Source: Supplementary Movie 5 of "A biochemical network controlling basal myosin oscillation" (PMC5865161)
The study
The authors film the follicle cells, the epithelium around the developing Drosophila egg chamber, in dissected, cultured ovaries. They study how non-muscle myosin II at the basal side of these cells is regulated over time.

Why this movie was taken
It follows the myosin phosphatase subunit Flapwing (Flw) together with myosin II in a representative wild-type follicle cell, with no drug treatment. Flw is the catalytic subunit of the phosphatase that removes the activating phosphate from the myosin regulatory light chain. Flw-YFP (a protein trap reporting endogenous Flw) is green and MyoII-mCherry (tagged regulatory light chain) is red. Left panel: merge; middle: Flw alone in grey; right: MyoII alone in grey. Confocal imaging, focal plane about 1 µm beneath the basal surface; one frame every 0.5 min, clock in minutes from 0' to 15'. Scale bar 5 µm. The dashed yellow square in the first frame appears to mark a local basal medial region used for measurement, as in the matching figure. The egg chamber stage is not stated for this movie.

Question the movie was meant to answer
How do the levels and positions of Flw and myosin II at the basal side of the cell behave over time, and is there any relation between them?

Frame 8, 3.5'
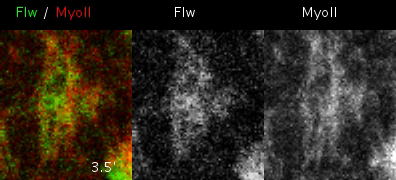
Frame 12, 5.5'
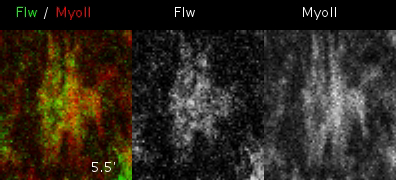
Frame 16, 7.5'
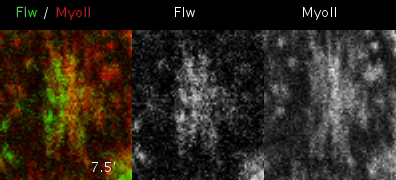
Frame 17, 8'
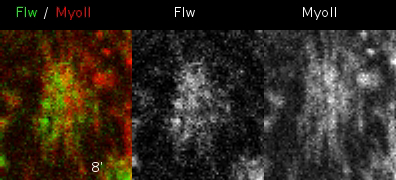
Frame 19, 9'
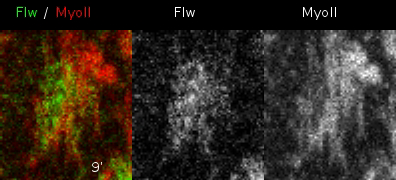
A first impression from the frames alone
An oblique MyoII strand is replaced by a round clump, which then merges into the Flw-poor flank cluster. Seen: at 5.5-6' a thin MyoII strand leaves the flank at an angle to the longitudinal bundles. It is shorter and fainter at 6.5'. At 7' an oblong patch lies along its course, rounding and brightening by 7.5-8', and by 9' it joins a second dense patch. The notes treat the round clump as appearing at 7.5' and miss this precursor. Inference: an oblique actomyosin cable may have contracted or snapped and recoiled into a compact aggregate, a different assembly route from the parallel basal bundles. Little Flw matches the clump.

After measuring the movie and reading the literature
Slanted myosin strand precedes one bright clump
In one follicle cell, one of three bright myosin clumps at the cell's flank followed a faint slanted strand at the same spot, but the clump carried about four times more signal, so it cannot simply be the strand contracted into a ball.

What cannot be tested comes first: with one focal plane, one frame per 30 s and no membrane, F-actin or ROCK marker, this movie cannot show whether strand material enters the clump or whether both lie in the same cell. The sequence is one event in one cell.

Seen. A faint oblique MyoII strand about 2.4 um long stands out at the right flank at 5.5-6', modestly above background searches. It fades at 6.5'. At 7' an oblong patch lies on the same axis within a few pixels; by 7.5-8' it is rounder and brighter, and by 9' it has fused with a second patch nearer the bundles. The observation is confirmed. The field jumps about 7 px between 7.5' and 8' and extra spots appear at 7.5', so part of the change at that moment may be focus.

Interpretation. A strand that contracts should keep about its own signal. Here the signal halves and then reaches 2.7 times the strand before the merge and about four times after it, partly because of the merge. Medial MyoII and Flw stay steady, and the clump brightens for a further minute after the jump. The same flank produces two more clumps, at 1.5-2' and 13-15'. Neither has a clear strand, although the line score is raised at one early frame before the last clump and does not separate strands from blobs. I infer local recruitment of MyoII, with the strand at most an optional seed.

Against my earlier reading. I had taken the clump for an edge pulse that spreads inward, as the paper describes. Centred measurements give a flank lead in 1 of 3 clumps, and the half-rise order there is not monotonic. In Movie 9 the right flank peaks after the centre begins to rise. I do not claim inward spread. All three clumps here are Flw-poor relative to the medial region, but the two flank pulses in Movie 9 are not clearly so, so Flw-poor clumps are shown for this cell only.

Other movies and print. None of five other movies shows a strand becoming a clump by eye. Fig. 2g shows this cell at 6 and 9 min with both features visible and unremarked; Fig. 4 and Supplementary Figs 2 and 7 do not describe them. The source reports MyoII exchange with the cytoplasm, which fits recruitment. Filopodia and whip-like structures in these cells are other candidates for the strand. What remains new is a single unremarked strand under one clump: an ordinary local pulse with an interesting but unproven starting point.

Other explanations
1) The strand contracts or snaps and recoils (first reader): about 8 %. For: same place and axis; aspect falls from 2.2 to about 1.4. Against: signal halves first, then exceeds the strand 2.7-4 times; half-maximum length along the axis shrinks only from 21 to 14-17 px; no directed recoil. A small contraction followed by recruitment cannot be excluded at 30 s sampling.
2) Focus or sample movement reveals an existing clump: about 12 % as main cause, likely a contributor at 7.5-8'. For: the 7 px jump and spot excess. Against: medial MyoII and Flw are steady, the patch exists at 7', brightening continues to 9', and clumps recur.
3) The strand is a protrusion (filopodium, whip-like structure) or belongs, with or without the clump, to the neighbour: about 10 %. For: such protrusions exist in these cells; a dark gap lies beside it. Against: the clump becomes continuous with this cell's bundle. Untested without a membrane marker.

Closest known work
Nearest: PMC5865161 (opened, the source): same cell, MyoII pulses, exchange-dominated MyoII turnover, junction-first ROCK flow. Left as new: one unremarked strand at the site of one flank clump.
PMC7174421 (opened, passages): DV-polarised intercellular filopodia from basal stress fibres; a candidate identity for the strand, no conversion to a clump.
PMC7263567 (opened, passages): whip-like structures at tricellular junctions; myosin-free protrusions and pulsing detached fibres in integrin mutants.
PMC5399299 (opened, passages): adhesion sets where ROCK and MyoII lie; no strand-to-clump.
PMC4759631 (opened, opening passages): Flw controls basal oscillations.
PMC11001887 (opened, passages): pulsatile networks and ruffles in later stages.
PMC5783953 (abstract only): theory of nucleation, growth and coalescence of actomyosin-dense regions.

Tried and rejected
My own inward-spread reading: 1 of 3 clumps, non-monotonic even there; dropped. Calling the Movie 9 flank patches low in Flw: not supported by measurement; dropped. Line score as a strand detector: also responds to clumps. A movie-wide spot threshold found nothing where spots are visible and was replaced by a per-frame detector. Unregistered apertures were dropped because of the 7 px jump. Low-threshold shapes merged the clump with its surroundings, so half-maximum segmentation was used. Conservation of strand material fails.

